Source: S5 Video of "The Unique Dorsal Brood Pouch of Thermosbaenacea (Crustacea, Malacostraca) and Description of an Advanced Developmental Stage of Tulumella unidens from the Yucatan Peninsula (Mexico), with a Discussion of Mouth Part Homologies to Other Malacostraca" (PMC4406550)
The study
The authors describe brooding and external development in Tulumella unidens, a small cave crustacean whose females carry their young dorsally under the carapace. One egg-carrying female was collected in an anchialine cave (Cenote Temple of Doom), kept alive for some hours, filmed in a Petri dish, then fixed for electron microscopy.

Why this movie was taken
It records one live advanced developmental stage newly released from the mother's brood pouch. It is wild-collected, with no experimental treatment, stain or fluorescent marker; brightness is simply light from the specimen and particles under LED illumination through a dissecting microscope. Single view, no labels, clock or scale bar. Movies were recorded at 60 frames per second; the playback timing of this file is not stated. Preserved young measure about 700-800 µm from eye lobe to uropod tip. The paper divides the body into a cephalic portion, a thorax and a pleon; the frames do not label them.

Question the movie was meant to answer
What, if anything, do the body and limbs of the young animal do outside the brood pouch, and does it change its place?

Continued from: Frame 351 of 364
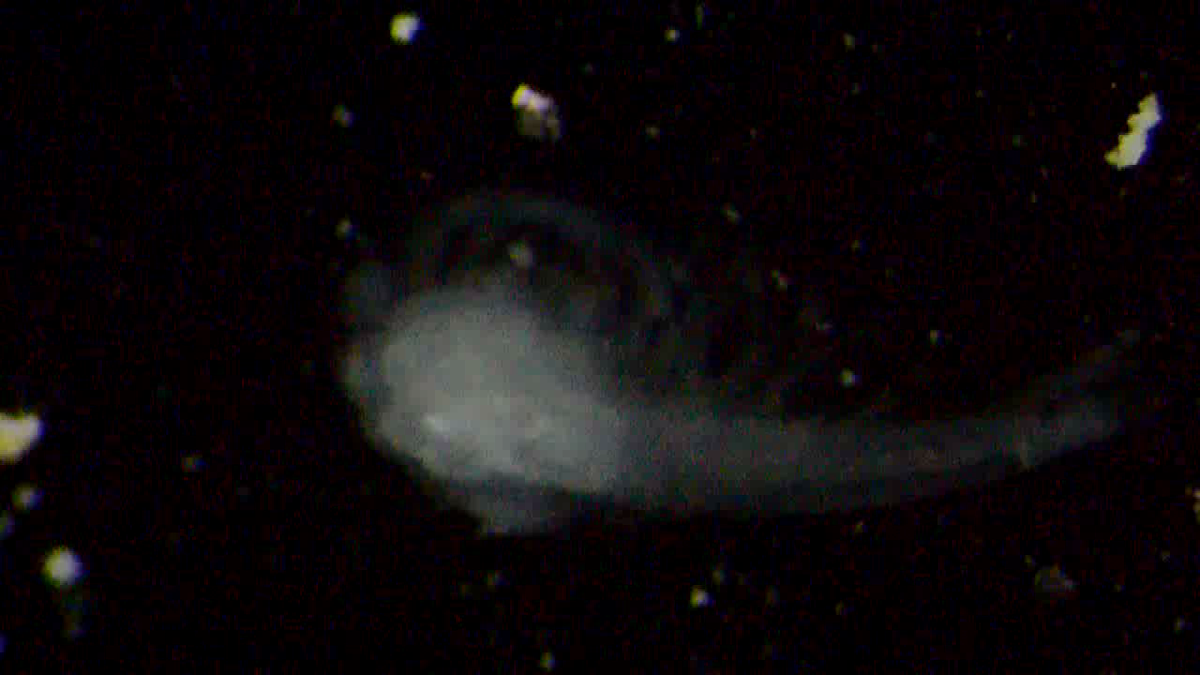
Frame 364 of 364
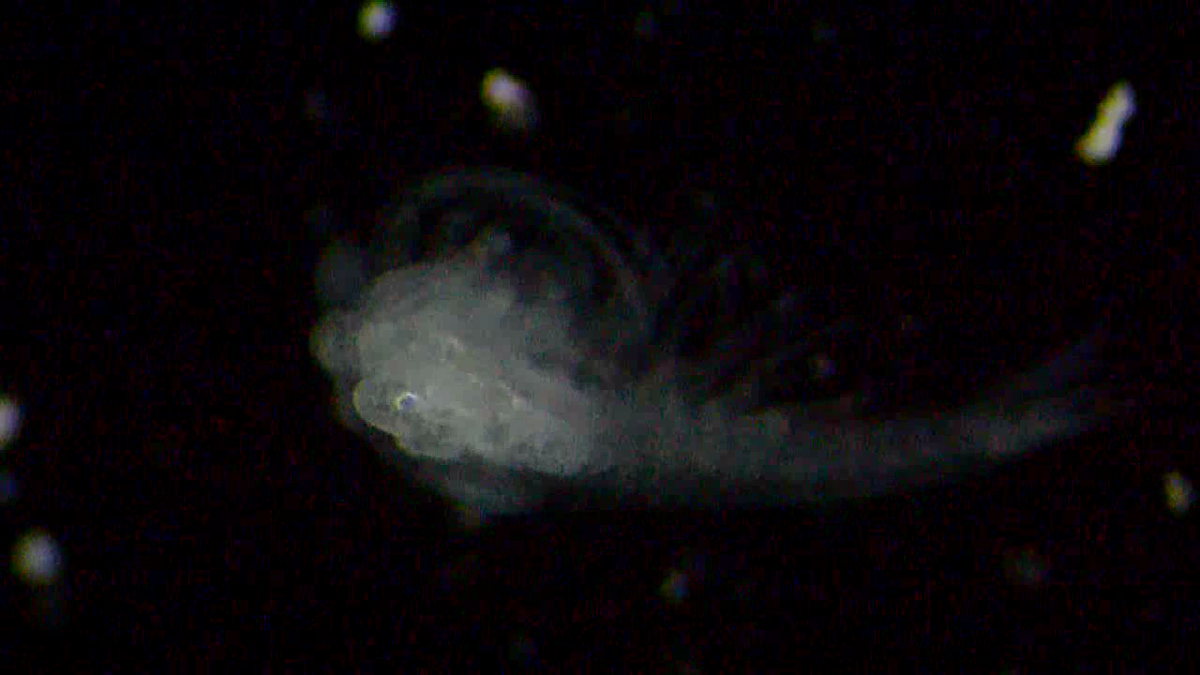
The young animal ends the movie resting in its shallow ventral bend, with no new flexion or extension. Only its anterior trunk shifts, creeping ventrally by about 1-2% of body length relative to the particles while the pleon tip stays nearly level with them. This could be weak residual flexor tone or a slight roll, but changing focus through an oblique optical path could mimic it.

As the focal plane reaches the anterior trunk, the probable yolk mass regains its lobed margin and refractile droplets, so these survived the flips intact, as midgut reserves should. The small body inside the limb arch drifts and blurs with the free particles as the trunk edges toward it, which strengthens the debris reading. The arched limbs and oblique strands stay spread, without a resolved beat.

Overall, this young can flex and extend its trunk repeatedly outside the pouch, so its axial neuromuscular system probably already works. The frames show small shifts but no sustained swimming; independent limb beating remains unproven.

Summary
The young *Tulumella* already bends its trunk, probably through opposing flexor and extensor muscles driven by the ventral nerve cord. It starts gently flexed (frame 1), bends between frames 1 and 46, and by frame 70 has folded its pleon beneath the thorax. It holds this curl past frame 176; a displacement near frame 130 follows a jolt to the dish and is probably passive. The curl loosens by frame 222, and the pleon then swings out until the body is nearly straight (frames 222-295). After a quiet phase, the body folds, reopens, arches backward and bends ventrally again across frames 326-330, with a last small bend and reopening by about frame 336. These poses are far apart yet show no motion smear, so frames are probably missing and speed is unknown. The young then rests in a shallow ventral bend with its limbs spread (frames 336-364). A dense, lobed anterior mass, probably yolk in the midgut, keeps its lobed margin and refractile droplets whenever in focus. Playback timing is not stated, so I give frames and not seconds.

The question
The movie answers largely. The body clearly moves: the trunk flexes (34-70), extends (222-295) and repeats both (326-336). Thoracic limbs probably fold with the curl and spread when it opens (268-295, 336-364), but no independent beat is resolved. The animal does change its place, slightly: across the strokes of frames 326-336 the anterior body ends about a tenth of body length tailward of its starting place against the large particles, and it stays there. Dish jolts shift it by only about 2-4% without any stroke, so this step is probably its own, although the particles lie at another depth and some water movement could add to it. There is no sustained swimming.

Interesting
First, the slow curl and uncurl (1-295) bring almost no travel, whereas the later strokes leave the animal displaced backward, the direction of tail-flip escape in other malacostracans (krill: PMC10068603). An immature escape stroke is one explanation; a slow movement hidden by missing frames is another. Confidence is low. High-speed video with touch stimuli and nerve recordings would test this.

Second, the probable yolk mass keeps its lobes and droplets through the flips, so the young may still live on maternal reserves after its trunk can move. Woodlouse young in the pouch likewise move body and legs while yolk remains in the midgut (PMC3335405). I am moderately confident. Lipid staining, midgut sections, and survival of unfed young would test it.

Third, the curl may be a brooding posture that unrolls at release. In the paper's movie of a young leaving the pouch, its pleon emerges curled at the pouch rim, extends almost straight and later shortens again. The spread limbs here may be preparing for swimming or grasping, but thermosbaenacean hatchlings still lack the last one or two pairs of thoracic limbs (PMC13472170). Confidence is low to moderate for the posture and low for limb function. Filming young inside the pouch and after release, focused on the limbs, would show whether posture and limb activity change.

